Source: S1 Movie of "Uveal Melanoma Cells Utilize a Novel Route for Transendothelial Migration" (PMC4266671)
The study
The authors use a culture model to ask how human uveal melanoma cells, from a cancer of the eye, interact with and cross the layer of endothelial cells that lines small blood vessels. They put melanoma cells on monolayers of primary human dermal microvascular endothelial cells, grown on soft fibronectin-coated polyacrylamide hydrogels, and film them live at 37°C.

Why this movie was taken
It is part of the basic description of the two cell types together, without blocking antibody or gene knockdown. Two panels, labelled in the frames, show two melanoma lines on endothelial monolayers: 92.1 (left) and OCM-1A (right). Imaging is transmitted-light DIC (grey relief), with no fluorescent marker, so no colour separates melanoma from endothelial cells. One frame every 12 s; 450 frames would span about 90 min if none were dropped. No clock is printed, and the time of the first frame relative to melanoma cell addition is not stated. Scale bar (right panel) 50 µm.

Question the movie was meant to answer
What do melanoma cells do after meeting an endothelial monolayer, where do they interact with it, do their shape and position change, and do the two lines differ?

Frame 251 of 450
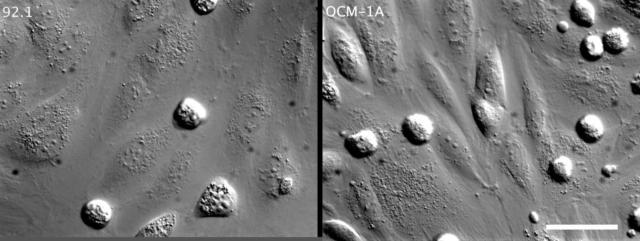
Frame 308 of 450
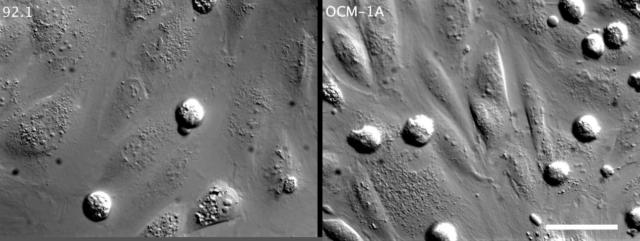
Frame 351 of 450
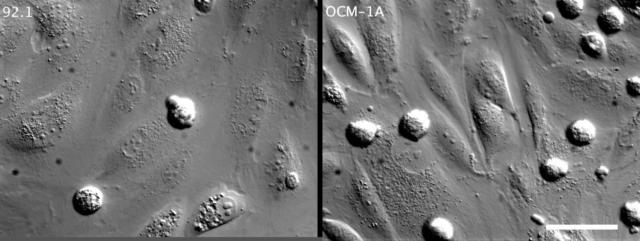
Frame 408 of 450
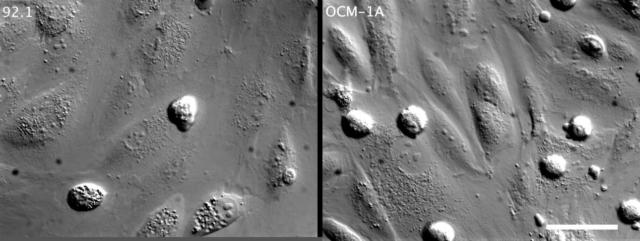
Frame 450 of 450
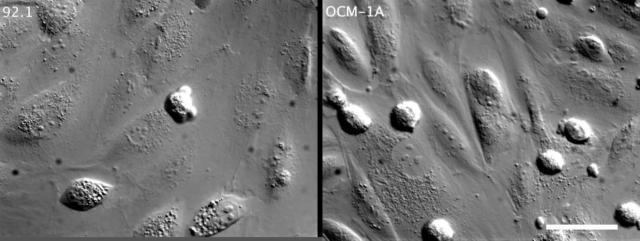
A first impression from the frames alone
A granule-free zone with a crisp arc forms around the endothelial nucleus beside a melanoma cell that still looks round. Seen: early on (frames 52-105) granules cap the upper side of this nucleus and lie around it. From about frame 321 a smooth disc containing the nucleoli is bounded by a sharp arc, with the granules crowded to the lower left. The disc adjoins the round melanoma cell, whose small persistent point faces it. The notes do not explain this. Reading 1: the arc is the nuclear envelope, exposed as the organelles move to one side. Reading 2: it is the front of a very thin melanoma lamella above or below the endothelial cell, sweeping the granules aside. The study's S3 Movie reportedly shows thin actin sheets around bodies still domed in DIC, which makes reading 2 possible. A similar nuclear outline about as large was faintly visible before melanoma arrival, which favours reading 1.

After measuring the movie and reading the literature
The sharp arc is the nucleus's own edge
In the one cell examined, the smooth, sharply outlined disc is most likely the blood-vessel lining cell's own nucleus, because a ring of the same size around the same spots was already there before any tumour cell arrived.

A broad, flat endothelial cell in the right panel lies below two melanoma cells that stay round. Late in the movie its nucleus stands out as a smooth disc with nucleoli and a sharp edge, with granules crowded below and to the left. The first reader asked whether that edge is the nuclear envelope or the front of a thin melanoma sheet. The movie has no DNA, membrane or actin label, so the answer below is an inference from one cell.

The frames before the tumour cells arrive are the main test. With contrast stretched, a ring around the nucleoli is plain in frames 45-84. A contour fit is stronger than all null fits in the cell's own granules in 16 of 17 frames, including 6 of 7 before arrival; frame 30 fails and two passes are thin. In frames 45-84 the radius is 19.5-19.8 px, and in frames 380-448 it is 19.3-19.9 px, about 14 um. In between it reads 20.0-21.7 px, when part of the ring is hidden. The lower-left arc shows no steady advance from the nucleoli. An advancing front should appear after the tumour cell and move; this edge does neither.

Some measurements do not help. Null fits return similar radii, and the ring is no rounder than they are, so size and shape alone prove nothing. Fits at frames 10, 30, 130 and 200 depend more on the starting point.

The clearing of granules is weaker than it looks. By eye, coarse granules cap the upper edge early and not late. Measured, the upper-left rim texture falls from 16.6 to 8.4 by frame 84, before any tumour cell, is lowest in frames 200-340, and then rises again. Why the edge looks crisper late is untested: the melanoma cell moves off it, light changes at cell addition, and granules move. General sharpening is not supported.

S3 shows, by eye, about 3 of 5 endothelial nuclei with an outline, nucleoli and surrounding granules. It also shows that OCM-1A cells can spread thin actin sheets, so an unseen sheet elsewhere is not excluded.

The paper's text and all seven figures say nothing about this disc. Its silence is not novelty: a smooth nucleus among granules is the ordinary DIC look of a flat cell. I score it as ordinary.

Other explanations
(1) Melanoma lamella front forms the arc (about 3%). For: S3 shows thin F-actin sheets beyond a body still domed in DIC; the round cell has a point facing the disc. Against: the ring precedes the cell and shows no steady advance. No F-actin label here, so an unseen lamella that does not form the arc is not excluded. (2) Melanoma-triggered granule or nuclear movement added to the nuclear-edge reading (about 5%). For: rim texture is lowest in f200-340. Against: most of the fall (16.6 to 8.4) precedes arrival and texture rises again later; no melanoma-free control over the same time; n = 1. The late rise may include the melanoma cell's edge; untested. (3) Focus or display change as sole cause of the crispness (about 15%). For: brightness jump at f89-91. Against: granule-field sharpness does not rise, 11.3 at f84 to 9.5 at f450, in a fixed box not corrected for drift.

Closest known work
PMC4266671 (source; opened): same movie; reports intercalation and transient projections under the monolayer, nothing on endothelial nuclei or granules. PMC4183660 (opened, keyword passages): cancer cells incorporate into endothelium before transmigrating; the passages returned do not discuss endothelial nuclei. PMC6433661 (opened, keyword passages): electron microscopy of melanoma and breast cancer cells on brain endothelium; Hoechst used as a stain, no nuclear exposure or granule clearing in the passages returned. That a flat cell's nucleus looks smooth among granules in DIC is established knowledge, not taken from a paper opened here. Nothing is left as new.

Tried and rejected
Rigid circle fit often locked onto nucleoli; replaced by a contour fit. The null of a check included positions near the nucleus; redone at 32 px or more from its centre for 17 frames, though large null contours can still graze the ring. Texture from a check dropped and remeasured in a check. Phase correlation gave inconsistent shifts once melanoma cells entered the boxes, so no drift-corrected movement is claimed. Control nuclei in S1 were too small, dense or crossed by melanoma cells to score.

